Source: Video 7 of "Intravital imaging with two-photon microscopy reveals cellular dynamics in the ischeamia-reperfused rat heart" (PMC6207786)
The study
The authors hold the left ventricular wall of living, anaesthetised rats with a suction stabiliser, film the beating heart by two-photon microscopy, and study cardiac muscle during and after temporary coronary artery occlusion.

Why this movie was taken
It applies their motion-analysis program to an injured heart (ischaemia then reperfusion; 15 min/15 min or 30 min/30 min, the text is unclear) of a GFP-transgenic Lewis rat. Green is GFP, expressed ubiquitously. The legend, shared with Video 6, lists red as isolectin B4 (endothelium) and TMRE (mitochondrial membranes), and blue as labelled dextran (blood flow); which red dye applies here is unsure. Upper panels: fluorescence, without and with a reference grid that is deformed to follow tissue movement. Lower panels: computed map, without and with the grid; blue is relaxation/expansion (label 拡張), red is contraction. These map colours are not dyes. Axes in pixels. Acquired at 15 frames/s, stated to play in real time; no clock. Scale bar stated as 20 µm.

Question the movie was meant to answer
How does local tissue movement over heartbeats compare between regions of high and low fluorescence intensity?

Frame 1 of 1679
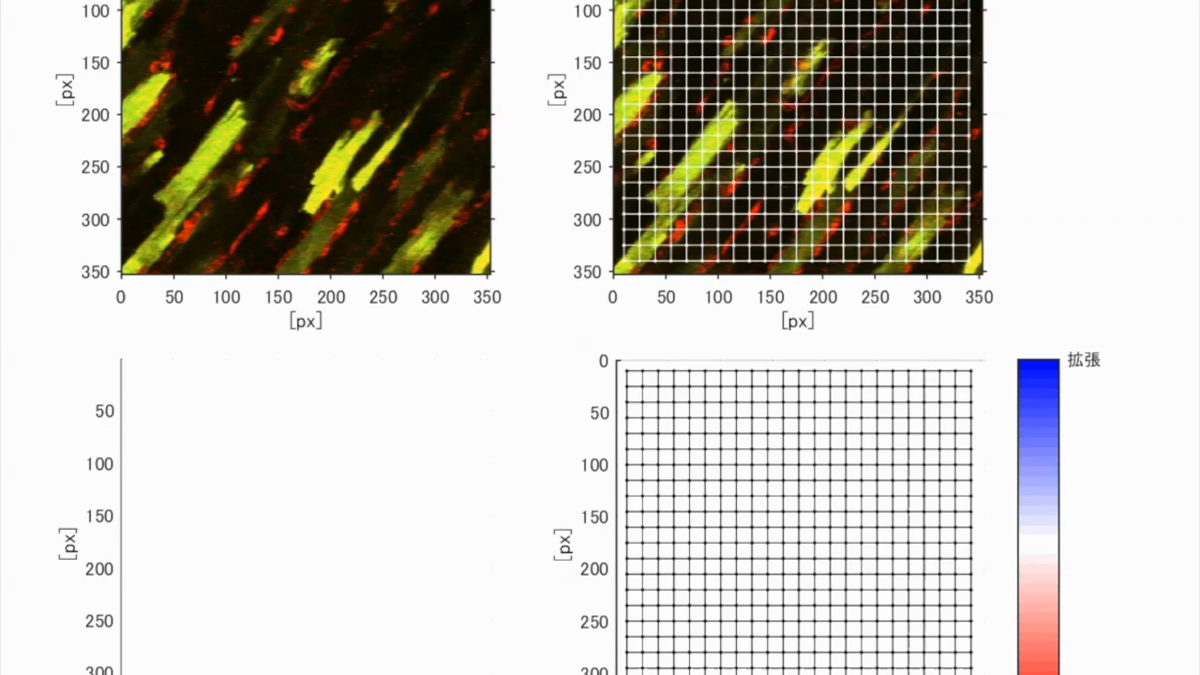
This is living left ventricular muscle in an anaesthetised rat, after a coronary artery was blocked and reopened. Cardiomyocytes lie in parallel, joined end to end by intercalated discs; the stepped ends of the bright cells probably mark these junctions. In each beat, an action potential admits calcium, which triggers further release from the sarcoplasmic reticulum. Myosin then shortens the sarcomeres, and calcium reuptake lets them relax. Both steps need mitochondrial ATP and capillary oxygen, which ischaemia cuts off; reperfusion can add calcium overload, oxidative damage and membrane rupture.

GFP should be in every cell, yet a few myocytes shine strongly while neighbours are faint or almost dark. Injured cells may have leaked GFP, but uneven transgene expression or cells lying out of focus could look the same. The second label forms broken, narrow tracks between and along myocytes, which fits isolectin-marked capillaries better than TMRE, expected to fill healthy muscle cells. Its apparent overlap with GFP in the brightest cells could be mitochondrial signal or spectral spillover.

The undeformed grid and neutral map set the mechanical reference, so this frame cannot show which cells contract. The coming beats will test whether bright and dim regions deform differently, although a dim cell can also be pulled passively by its neighbours.

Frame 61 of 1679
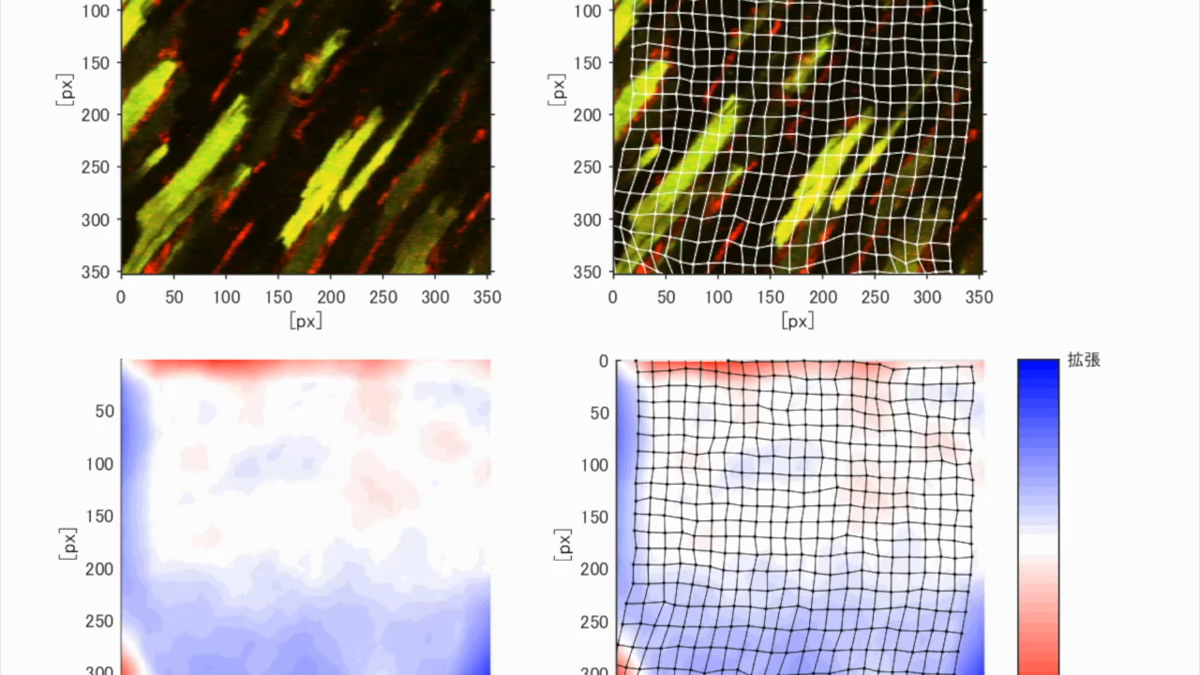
The muscle is jerked along its fibres about three times here, once per heartbeat, carrying myocytes and capillaries together. Each recorded image is held for about six movie frames, so this is only ten images, roughly 0.7 s at 15 images a second. The first beat leaves the upper tissue alone looking stretched, the second shifts the field without stretch, and the third, in the current frame, leaves only the lower tissue stretched. There the central GFP-bright myocyte looks about a third longer, because its lower end has moved along the fibre axis while its upper end stays nearly still.

The edge of each expansion cuts straight across the fibres, parallel to the scan lines. Muscle joined end to end should not stretch along such a line, so the tissue probably jumped while the scan was passing it; diastolic lengthening is a poorer fit. Expansion covers bright cells, faint cells and dark gaps alike, so GFP level does not separate the mechanics. The bright cells keep their GFP, which gives no sign of new leakage; the fainter lower cell may have left the focal plane.

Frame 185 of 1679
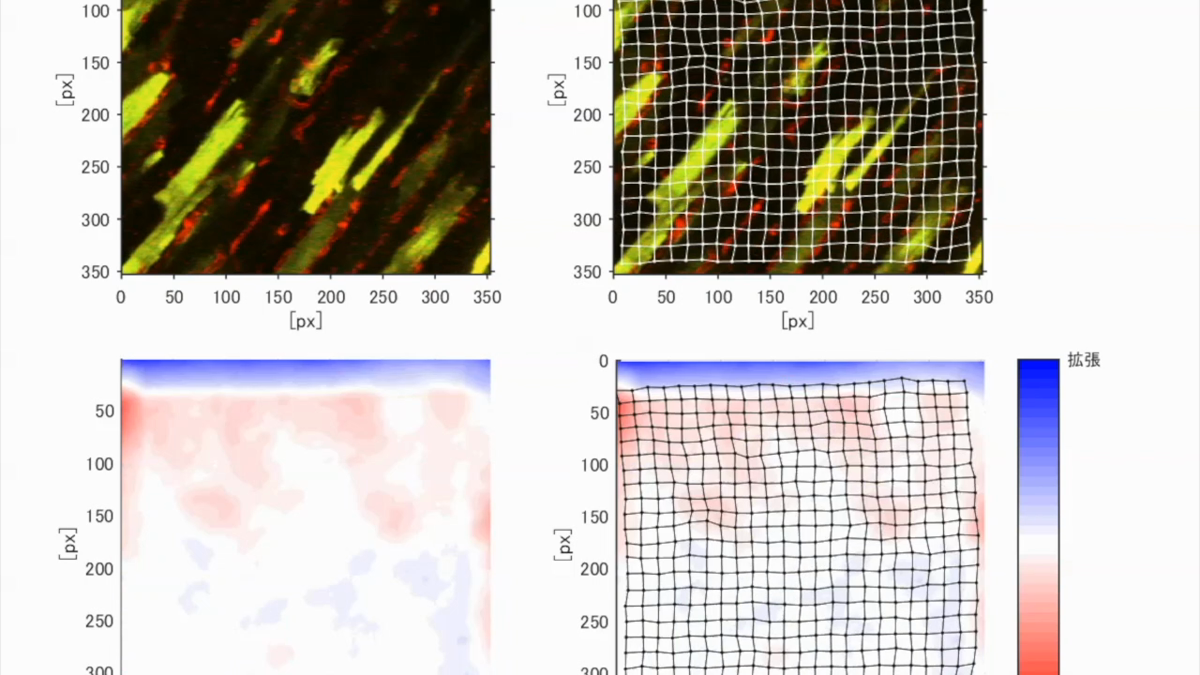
The muscle goes through five more beats and is back near its reference shape now, so the large deformation among them was brief. In one image the central GFP-bright myocyte looks about 60% longer, with both ends apart along the fibres and expansion over nearly the whole field; in the next image it has its usual length. Two other beats expand the upper and middle tissue, and one expands only the upper tissue.

In the unaligned recording of this field (Video 6) the tissue jumps by about 60 µm, mostly along the fibres, at every beat, about every 3.75 images. Each beat therefore meets the scan about a quarter of a field away from the last, and the stretched band moves with it. The weak compression in the upper tissue now has the same source: it follows a jump, when upper rows are scanned before the tissue has sprung back. It spans bright cells, faint cells and gaps, so it is not evidence of systolic shortening in particular cells.

The faint cells near the central myocyte regain their signal and the bright corner cell re-enters, so their dimness came from displacement or focus, not GFP leakage.

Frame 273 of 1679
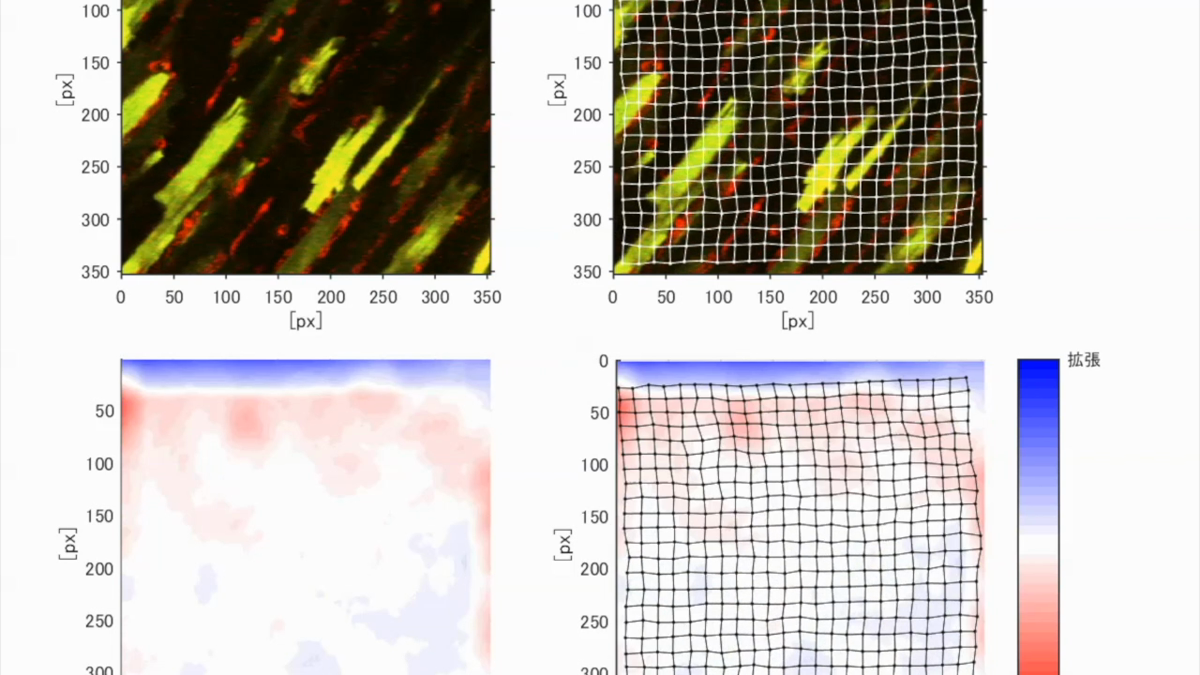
The heart keeps beating about every 3.75 images, and the muscle is caught in one more near-whole-field stretch that lasts a single image. The two largest GFP-bright myocytes lengthen as their ends move apart along the fibre axis, the central one by about 60%, and expansion includes faint cells and dark gaps. This comes fifteen images, about one second or four beats, after the previous large stretch. Before it, one beat stretched only the upper tissue; after it, another stretched the upper and middle tissue.

Muscle cells roughly conserve volume, yet the central cell does not narrow as it lengthens and its outline covers about 80% more area. Ventricular filling cannot do that, whereas tissue moving with the scan is drawn out along its path without narrowing. A tilt exposing more of the cell could add to it.

Now the upper tissue shows the same weak compression as after earlier jumps. Its patches shift between visits without matching particular cells, so they do not mark injured or contracting myocytes. The bright cells keep their GFP, giving no sign of new membrane rupture.

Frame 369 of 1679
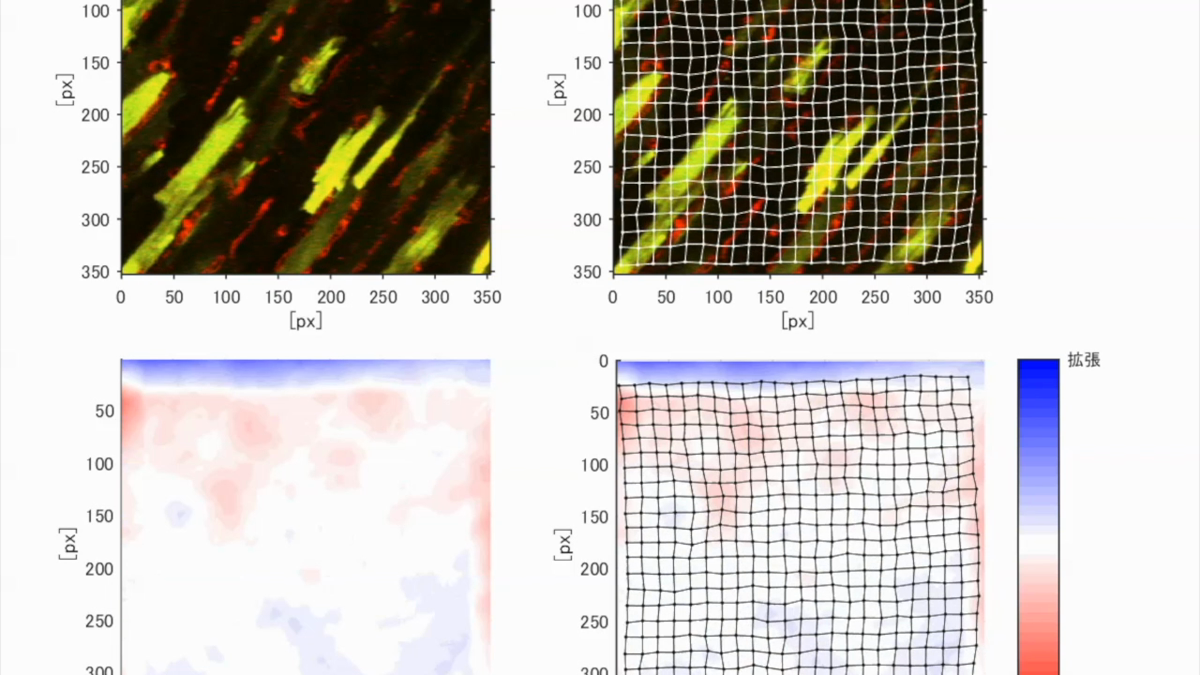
The muscle makes another brief excursion and is back near its reference shape in the next image, so it returns to position within about a tenth of a second. At the peak the central GFP-bright myocyte looks about half longer as both ends move apart along the fibres, and it keeps its GFP. Expansion again includes faint cells and dark gaps. Its most intense patch, beside the upper-left bright myocyte, coincides with a crumpled grid, so it may be a tracking failure rather than a weak or overstretched cell.

In rat hearts frozen at chosen phases, sarcomeres average about 1.6 µm at peak systole and 1.9 µm in diastole (PMC13057215), a change of roughly a fifth. Lengthening by half is therefore mostly the heartbeat's jump drawn out along the scan, not sarcomere stretch.

Other beats here expand only the upper tissue, early in the interval, and the upper and middle tissue near its end. The weak upper compression comes and goes between them, so it is not sustained contracture. GFP brightness still does not predict deformation.

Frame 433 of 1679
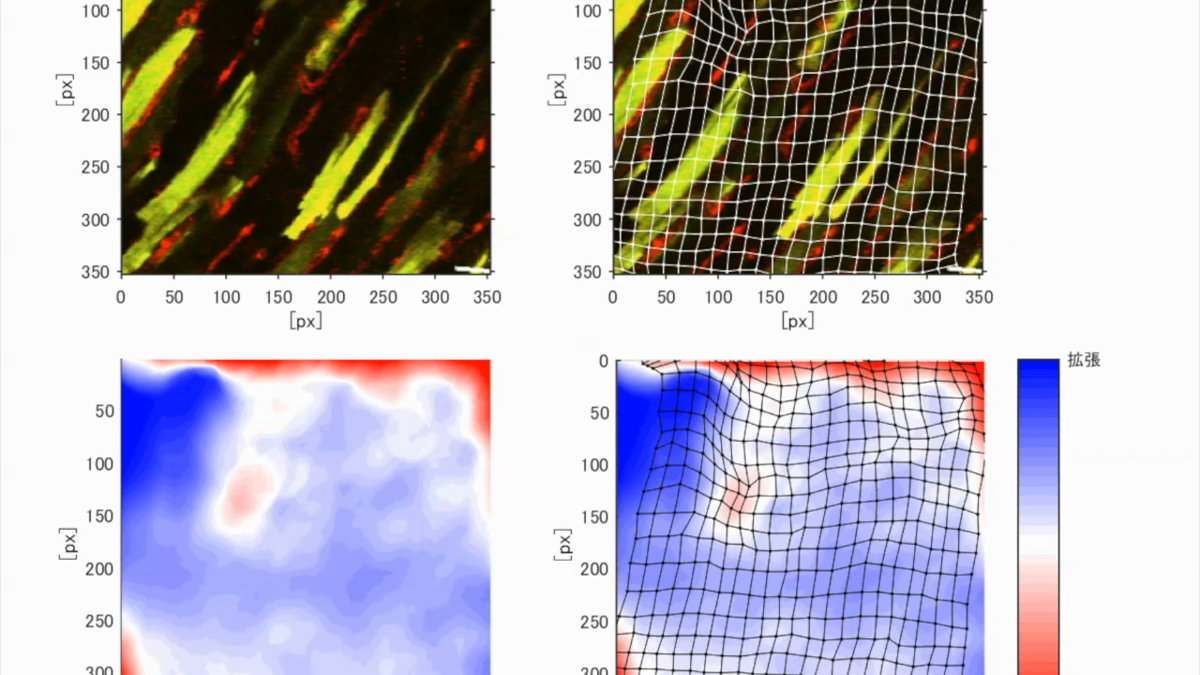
The muscle is caught by another beat, which jumps midway through the scan and makes most of the field look stretched. The previous large stretch was fifteen images, about one second, earlier. Between them, one beat shifts the field without stretching it and the next expands only the lowest tissue, lengthening the central GFP-bright myocyte by about an eighth. Now that cell is a little over a quarter longer, keeps its GFP and lies more steeply.

Broad expansion crosses bright cells, faint cells and dark gaps alike. The strongest block includes the bright upper-left myocyte, but the two other large bright cells stretch no more than their faint surroundings, so brightness still does not predict strain. The compressed patch beside a myocyte's upper end lies where the grid crumples, so it probably reflects poor tracking rather than local contraction.

The tilted bar that enters with the tissue is the recording's own scale bar, carried in when the alignment cancels the beat's jump. The unaligned recording shows the same lengthening, so alignment did not create it.

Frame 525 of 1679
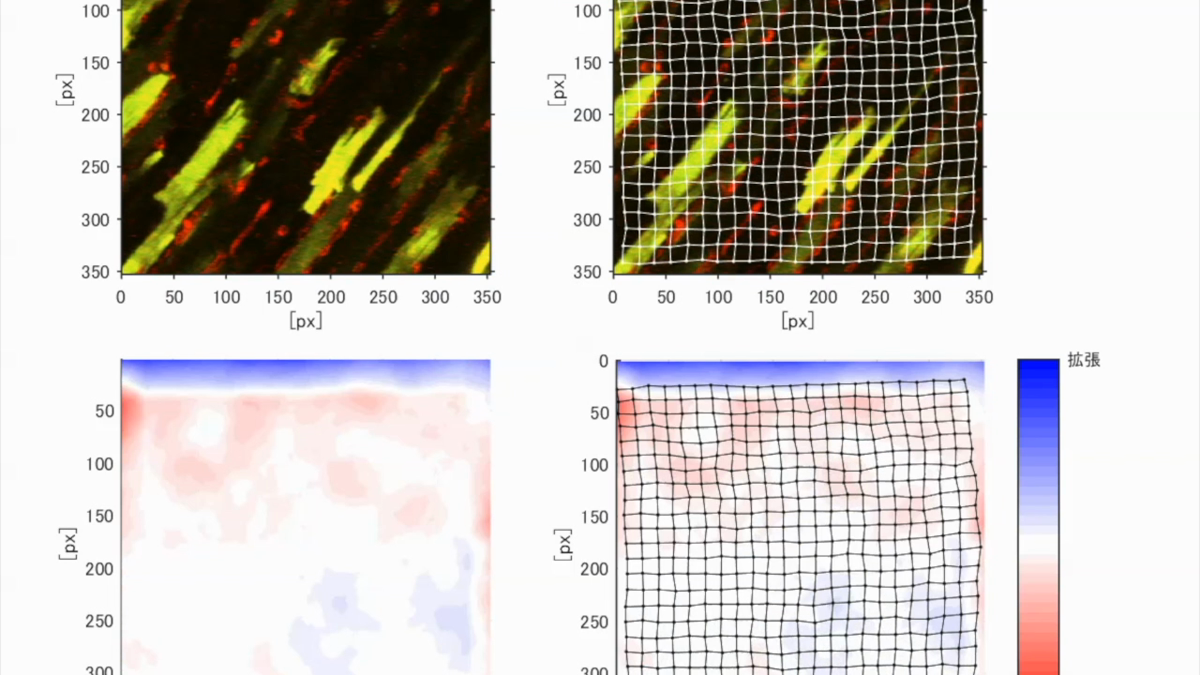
The muscle recoils from the stretch within one image and is then moved by four more beats, each catching a different part of the tissue. The first expands the upper tissue, the second shifts the field without stretch, the third stretches only the lower tissue and the fourth expands the upper and middle tissue. In the lower stretch the central GFP-bright myocyte becomes about a quarter longer with its upper end still; it is back to usual length in the next image, GFP intact. The crumpled tracking beside one cell's end clears between these moments, which supports a tracking failure there.

This lower stretch follows the last large one by eleven images, about three beats, instead of fifteen. The beats themselves stay even, 3.6–3.8 images apart in the unaligned recording, so only their meeting with the scan has slipped. A breath once per second should not skip in this way.

Weak compression returns now in the upper tissue, again spanning bright, faint and dark areas, as it does after each jump. Stunned muscle, known from other work to contract poorly after brief ischaemia, cannot be recognised from it.

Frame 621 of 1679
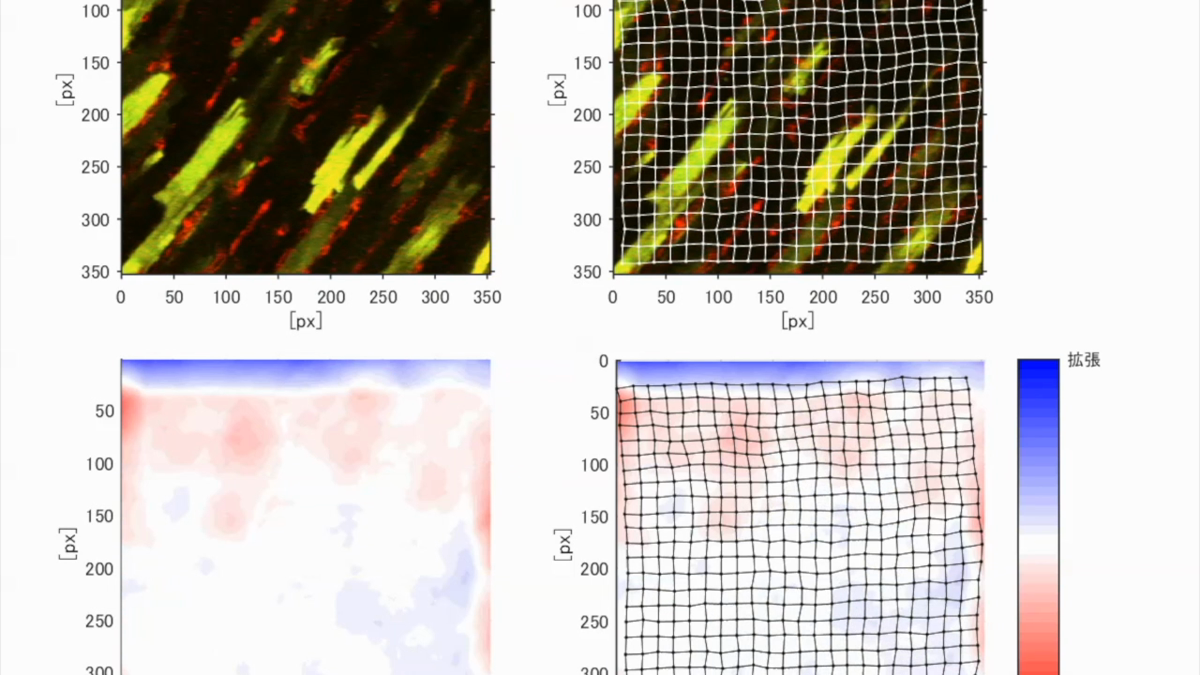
The muscle makes one more lower-field excursion and is back near its resting shape in the next image. The central GFP-bright myocyte lengthens by nearly half because its lower end travels along the fibre axis while its upper end barely moves. The small bright myocyte above stays unstretched, whereas bright cells, faint cells and dark gaps below share the expansion. Position in the field, not GFP level, separates them.

That boundary again cuts straight across the fibres. With a beat lasting about 3.75 scans, the tissue jumped late in this one. The next beat came earlier in its scan and expanded the upper and middle tissue, including the small bright myocyte, while the central cell lengthened little. The same cells therefore look stretched or unstretched according to when the beat meets them. The scale bar is dragged into view on an earlier beat without elongated cells and is absent during the lower stretch, as expected if alignment only cancels bulk shift.

The weak upper compression comes and goes, and the bright cells keep their GFP.

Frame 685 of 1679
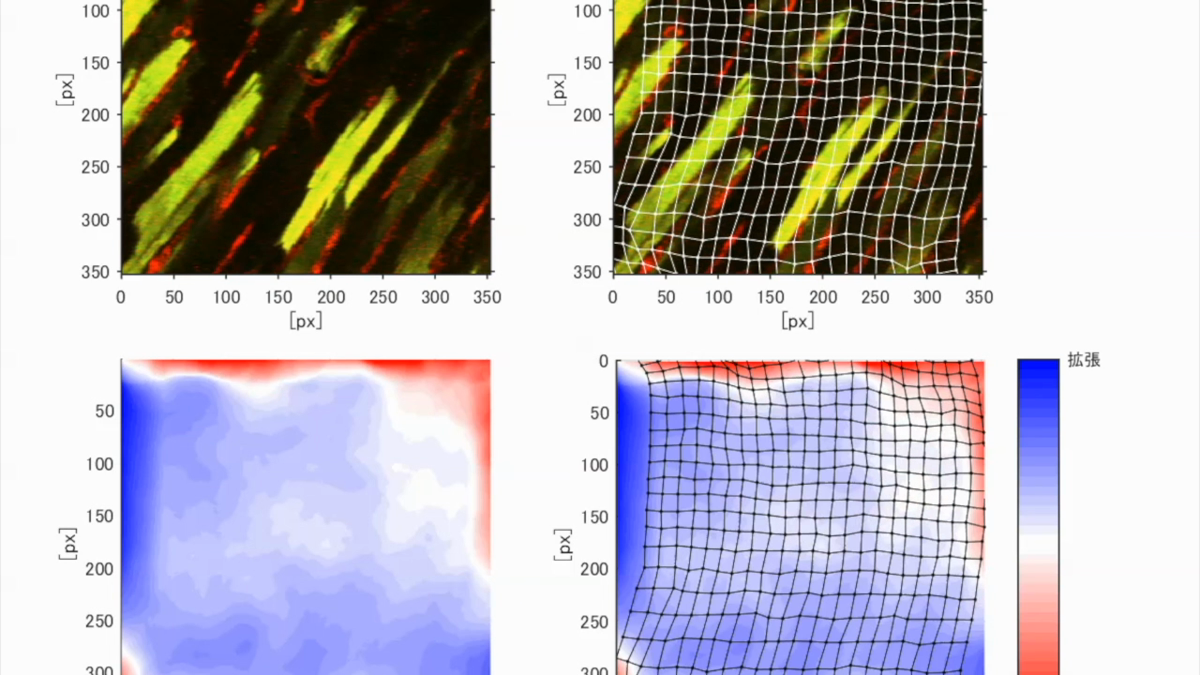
The injured muscle passes through two beats that leave its large cells unstretched, then is caught in another large stretch. The first expands only the upper tissue and the second merely shifts the field. In the third, now, the central GFP-bright myocyte becomes nearly 60% longer as its ends move apart along the fibres. The isolectin-like tracks beside it lengthen too. Capillaries cannot actively elongate, so vessels and muscle are being moved, or drawn out by the scan, together.

Expansion is strong on one flank and toward the lower tissue but near neutral in the upper opposite corner, crossing bright cells, faint cells and dark gaps. GFP level still does not predict strain.

Titin and collagen normally resist such extreme sarcomere stretch. The grid stays fairly upright above but slants below a line cutting across the fibres, so the beat's jump during the scan explains this near-whole-field stretch as well. The lower faint cell dims and the bright corner cell disappears, probably through focus or displacement, as before.

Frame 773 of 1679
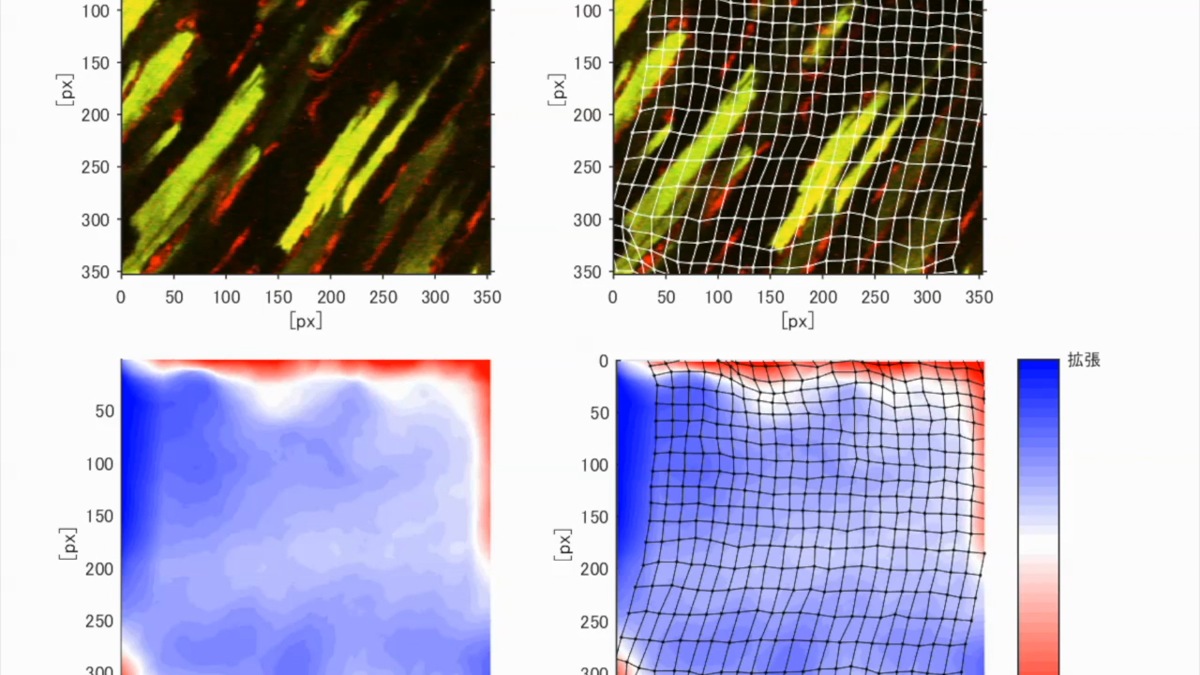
The injured muscle recoils within one image and, fifteen images or about one second later, is caught in almost the same stretched shape, because four heartbeats bring the jump back to nearly the same point of the scan. The unaligned recording gives one beat per 3.75 images, about 240 a minute at 15 images a second. The largest GFP-bright myocytes shorten to their usual length, hold it, then lengthen until their ends lie nearly where they did before, the central one by about 64%. That return gives no sign of cumulative slippage at cell junctions over this second.

The beats between catch other tissue: first the upper and middle part, then the uppermost strip alone, then a shift without stretch. This upward march is expected when each beat starts about a quarter of a field earlier in the scan. A compressed patch beneath the uppermost strip coincides with a buckled grid and is probably poor tracking.

Expansion now also reaches the upper corner that was neutral last time, again spanning bright cells, faint cells and gaps. The strain pattern therefore varies without following GFP, and the bright myocytes retain theirs.

